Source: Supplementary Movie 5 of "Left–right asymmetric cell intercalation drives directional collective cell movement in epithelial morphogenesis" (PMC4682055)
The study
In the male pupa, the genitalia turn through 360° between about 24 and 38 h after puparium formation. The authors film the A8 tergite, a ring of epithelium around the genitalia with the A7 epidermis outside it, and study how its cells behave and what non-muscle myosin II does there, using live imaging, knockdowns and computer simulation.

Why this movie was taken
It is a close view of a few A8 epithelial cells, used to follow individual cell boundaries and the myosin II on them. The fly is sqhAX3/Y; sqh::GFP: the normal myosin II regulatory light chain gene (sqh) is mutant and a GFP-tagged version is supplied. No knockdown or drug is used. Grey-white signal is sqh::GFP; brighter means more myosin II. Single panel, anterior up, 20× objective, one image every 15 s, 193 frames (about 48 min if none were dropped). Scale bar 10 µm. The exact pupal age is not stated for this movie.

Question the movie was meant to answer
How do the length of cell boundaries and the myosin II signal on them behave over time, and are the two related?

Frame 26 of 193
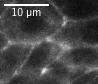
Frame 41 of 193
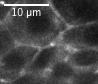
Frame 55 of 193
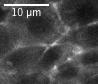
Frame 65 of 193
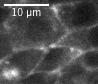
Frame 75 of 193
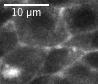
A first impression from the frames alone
One long-lived myosin focus stays with the tip of the right anterior cell while the junction it sits on changes identity. Seen: a bright focus marks this tip in nearly every sampled frame from about 22 to 187, roughly 40 min at 15 s per frame, as a spot, bar or streak. Foci on the oblique contact disperse within a minute or two. The tip first meets the left anterior and slanted cells. The focus then lies at one end of the new contact, and later slides along the transverse line past the small cell as the right anterior cell withdraws. The new contact's other end shows only intermittent accumulation, so myosin from the collapsed boundary appears to be inherited asymmetrically. Inference: the focus may belong mainly to the right anterior cell and help retract its tip, turning successive exchanges into one directional slide. It could instead be passive crowding at a high-tension vertex.

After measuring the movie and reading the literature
Myosin spot rides one retreating cell tip
In the one cell neighbour swap filmed here, a bright spot of the motor protein myosin stayed with one corner point through the loss of the old contact and the growth of the new one, brighter than the new contact's other end in 73 of 74 frames; why it stays there was not tested.

What cannot be tested comes first. This is one exchange in one movie with every cell labelled, so which cell owns the focus, whether it pulls, and whether other exchanges keep myosin on the same side are all unknown. The three other movies opened carry no myosin label.

In the A8 epithelium of the rotating male genitalia, cells slide sideways by exchanging neighbours. Here an oblique contact between a left and a right anterior cell shortens, vanishes, and is replaced by one lying across it. The reported focus is real. A tracker allowed no gaps follows it in 175 of 175 frames (11-185), the longest of 1,834 tracks. It never falls more than 16% in one frame, and the kymograph shows one unbroken line.

First it is the lower end of the oblique contact, brighter than the upper end in 68 of 71 frames. As the contact shortens, mean myosin doubles while the total falls only modestly, as crowding predicts. Then both end foci merge (frames 97-108), and a brighter spot emerges on the right with a weaker vertex on the left. Afterwards, while the ends separate from 2.0 to 8.5 um, the right is brighter in 73 of 74 frames. That it still marks the right cell's tip after about frame 160 is my reading of two diverging lines.

Four results narrow the first reading. The left end initially holds 73-80% of the focus's peak signal, so the asymmetry is a bias. The focus's summed signal rises at the exchange and then returns almost to its earlier level. Long life is shared: the upper vertex lasts 71 frames. And the clock printed on Fig. 4m implies 7-8.5 s per frame, not 15, so the duration is about 22 or 44 min.

The best explanation is ordinary in kind. Myosin enrichment at intercalating vertices, and vertex sliding, are known from the germband (PMC6037471). Crowding followed by retention at a vertex suffices; load on that vertex is inferred. What is left as new is one example of a focus held through an exchange.

The source paper displays this exchange in Fig. 4m and plots its whole-contact myosin; I found no comment on the focus in the passages read. The bars marking the new contact stop just short of it. If they are the measured regions, the reported fall in myosin after exchange leaves out the brightest end. Re-scoring the authors' other exchanges for which end keeps myosin would be the cheapest next test.

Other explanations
1. Actomyosin owned by the right anterior cell retracts its own tip (about 20%). FOR: the focus follows that tip through the exchange and later moves off the slanted/small-cell boundary. AGAINST: every cell is labelled; upper and other vertices also persist; one event.
2. Bright end of a line-long cable, with cells sliding under it (about 12%). FOR: streak along the line after about frame 148. AGAINST: compact vertex spot for most of the record.
3. Projection or a non-junctional body (about 5%). FOR: z-projected images, bright round body nearby (about frames 62-160). AGAINST: the focus precedes and outlasts it and lies on the junction line.
4. Different foci joined by the tracker (about 3%). AGAINST: no gap, maximum step 2.8 px, largest fall 16%. Material identity through the merger (97-108) is unresolvable, and steady position does not exclude turnover.

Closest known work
Nearest: PMC6037471 (opened by keyword; germband). Same: myosin II enriched at vertices during intercalation and polarised to T1-associated vertices; vertices of a contracting contact move independently and slide along cell peripheries. Differs: enrichment there is cyclic accumulation and dispersion, and the passages read treat contraction. Left as new: one example, in A8, of a focus held through an exchange with the right end of the new contact brighter (73 of 74 frames).
PMC4682055 (source, opened): same event, whole-contact signal only.
PMC5997448 (opened by keyword): hindgut cell sliding, no myosin bias detected.
PMC5516087 (opened by keyword): simulations of this rotation; no vertex myosin in the passages read.
PMC4915814, PMC6894751, PMC11756375, PMC5703647, PMC10156166: search abstracts only.

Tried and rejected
Replacement of the focus in skipped frames: rejected by frame-by-frame tracking. Unique persistence: rejected, other tracks last 66-71 frames. All-or-none inheritance: rejected, left end 73-80% at first. Repeated or spliced frames, saturation, bleaching: none explains the focus. Failed scripts: a check stopped on a lost track; the upper-vertex part of a check lost its track at frames 59-61, and those numbers were replaced by; a check printed nothing. Not runnable here: mosaic labelling, photobleaching, ablation, side bias over many exchanges.

